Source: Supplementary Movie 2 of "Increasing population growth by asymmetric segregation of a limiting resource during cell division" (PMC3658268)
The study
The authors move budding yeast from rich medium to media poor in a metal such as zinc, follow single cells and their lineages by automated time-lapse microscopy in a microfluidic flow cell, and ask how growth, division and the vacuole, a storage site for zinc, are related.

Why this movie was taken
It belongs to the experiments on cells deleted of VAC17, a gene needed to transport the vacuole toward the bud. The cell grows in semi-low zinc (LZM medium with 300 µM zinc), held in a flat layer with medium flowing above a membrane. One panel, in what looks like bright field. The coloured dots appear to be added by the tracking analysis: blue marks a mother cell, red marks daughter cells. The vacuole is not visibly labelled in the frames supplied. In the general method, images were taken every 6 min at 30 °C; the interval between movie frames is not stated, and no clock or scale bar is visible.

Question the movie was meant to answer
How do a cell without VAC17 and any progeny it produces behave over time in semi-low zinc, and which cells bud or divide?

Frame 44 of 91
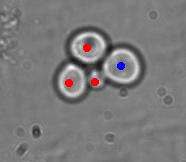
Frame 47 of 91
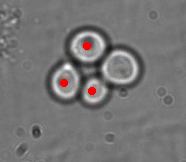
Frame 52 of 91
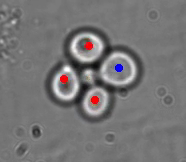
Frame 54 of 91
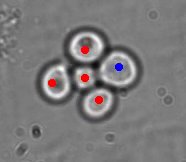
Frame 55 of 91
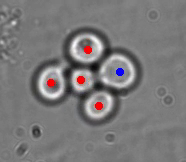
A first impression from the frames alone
The mother stops abruptly after her fastest cycles, without first slowing down. Seen: her bud-to-bud intervals shorten from about 11 to 9 to 8 frames. Her fourth bud reaches about four-fifths of her width, and then no growing bud follows for the remaining 30 or so frames after its probable separation. A gradually limiting nutrient would simply be expected to lengthen cycles or shrink buds first. Inference: a switch-like threshold, such as a buffered store falling below a level needed for Start, or a checkpoint responding to low zinc, fits better than proportional starvation. An unnoticed change in flow or medium would also give a sudden stop.

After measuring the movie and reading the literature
Mother stops suddenly; two daughters carry stalled specks
In this single lineage a yeast mother makes four buds without slowing and then stops, as the paper already says mothers do, while bud-like specks that never grow sit beside two of her four supposedly resting daughters.

The test that matters most could not be run: this movie holds one mother, with no unrelated cells, zinc signal, vacuole label or flow log. Nothing here can establish why she stopped.

What is seen, in 1 of 1 mother, is four buds at frames near 23, 34, 42-43 and 50-51, then no further growing bud to frame 91. Intervals are 11, 8-9 and 8-9 frames. With three intervals read to about a frame, the claim is narrowed from "faster and faster" to "no slowing before the last full bud". The fourth bud reaches 0.79 of her width. A complete cut-off of medium is unlikely because daughter 4 keeps enlarging (429 to 545 px2, frames 63-91). The frame interval is unknown; six minutes would make her faster than the paper's rich-medium rate.

The first reader missed two small bright bodies. One, clear from frame 63, lies between the mother, daughter 3 and daughter 4, with constant width for 29 frames. It appears when the mother's next bud was due, at her pole, and a small push separates her from daughter 3, so I first read it as her stalled fifth bud. Further measurement went the other way. It lies 11.9 px outside daughter 3's outline, as early buds do, but 17.8 px outside the mother's; its distance is steadiest to daughter 3 and the bridge is brighter to daughter 3, though below most true-parent controls. A similar body stays 21.6-23.6 px from daughter 2 while daughter 4 moves away. Simple halo overlap predicts 8 grey levels, not 67-80, but both bodies lie near the weak fringe radius, so some optical part remains possible. The bodies are dimmer and narrower than true early buds.

The mother is therefore probably unbudded, which leaves a Start threshold possible but untested. The narrower lead is that 2 of 4 daughters may have budded and stalled, against a plain G1 arrest; I give this 0.4. Movie 1 offers one long-lived tiny body of unknown parent.

The main finding is not new. The source paper says wild-type mothers keep a practically constant doubling time before arresting, and its supplement models division that halts below a minimum resource. Figure 5 shows vac17 daughters still accumulating at 10 h, so this mother's stop should not be generalised. Supplementary Figure 4, snapshots of this movie, could not be displayed. Related post-Start stalls are known in starved yeast and zinc-deprived mammalian cells.

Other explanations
1. The body is the mother's own stalled fifth bud (about 0.25): then she passed Start and the first reader's site of block is wrong. For: timing, pole, push. Against: 17.8 px outside her rim, where early buds lie about 11-12 px out.
2. Debris, ghost, D4's bud or optical feature (about 0.15): D4's distance drifts and its bridge is weak. Simple halo addition falls short almost tenfold, but the location at the fringe radius keeps an optical contribution possible.
These two, with the best reading, share the parentage question. For the cause of the stop:
3. Store falling below a threshold: the authors' own model; not measured here.
4. Change of flow or medium: full cut-off unlikely as D4 keeps enlarging to frame 91; a milder change not excluded.
5. Crowding at the budding pole by touching daughters: not testable with one mother.
6. Uneven or unknown frame spacing: at 6 min, intervals would be about 50-66 min, faster than the paper's 103 min in rich medium and about 180 min average for vac17. Frame counts must not be turned into minutes.

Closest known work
PMC3658268 (source, opened): nearest. Same: constant pace, then arrest, and a resource-threshold model. Differs: stated for wild type in low zinc; not for this vac17 mother; stalled tiny buds not mentioned in what I read.
PMC4586482 (opened, passages): vac17 new cells bud only after the vacuole reaches a given size; vac17 pep12 double mutants arrest unbudded in early G1. Differs: no zinc limitation.
PMC7000218 (opened, passages): zinc-deprived mammalian cells go quiescent after mitosis or stall in S phase. Differs: organism.
PMC1939877 (opened, passages): nutrient-depleted yeast failing G1 arrest stall in S phase. Differs: nutrient and culture state.
PMC3561091 (abstract only): nitrogen starvation delays G2/M.
Left as new: only the possible stalled buds on two daughters in one lineage.

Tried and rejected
I first assigned the frame-63 body to the mother (about 0.55) from timing and pole. Distance from the rim, bridge brightness with controls, and the matching D2 body turned this round, so that reading is now a rival. Simple halo overlap: rejected on amplitude, with the fringe-radius coincidence noted. Stage drift: none. Correlated frame-to-frame movement does not separate parents, as all cells move together (0.96-0.98 in y). Local maxima at frames 58-62 lie on D3's rim and cannot time emergence objectively. Back-tracked ring areas of small cells just before emergence and the mother's frame-91 area in a check are fit failures and not used. Movie 1 intervals could not be measured; its label area is only a proxy.

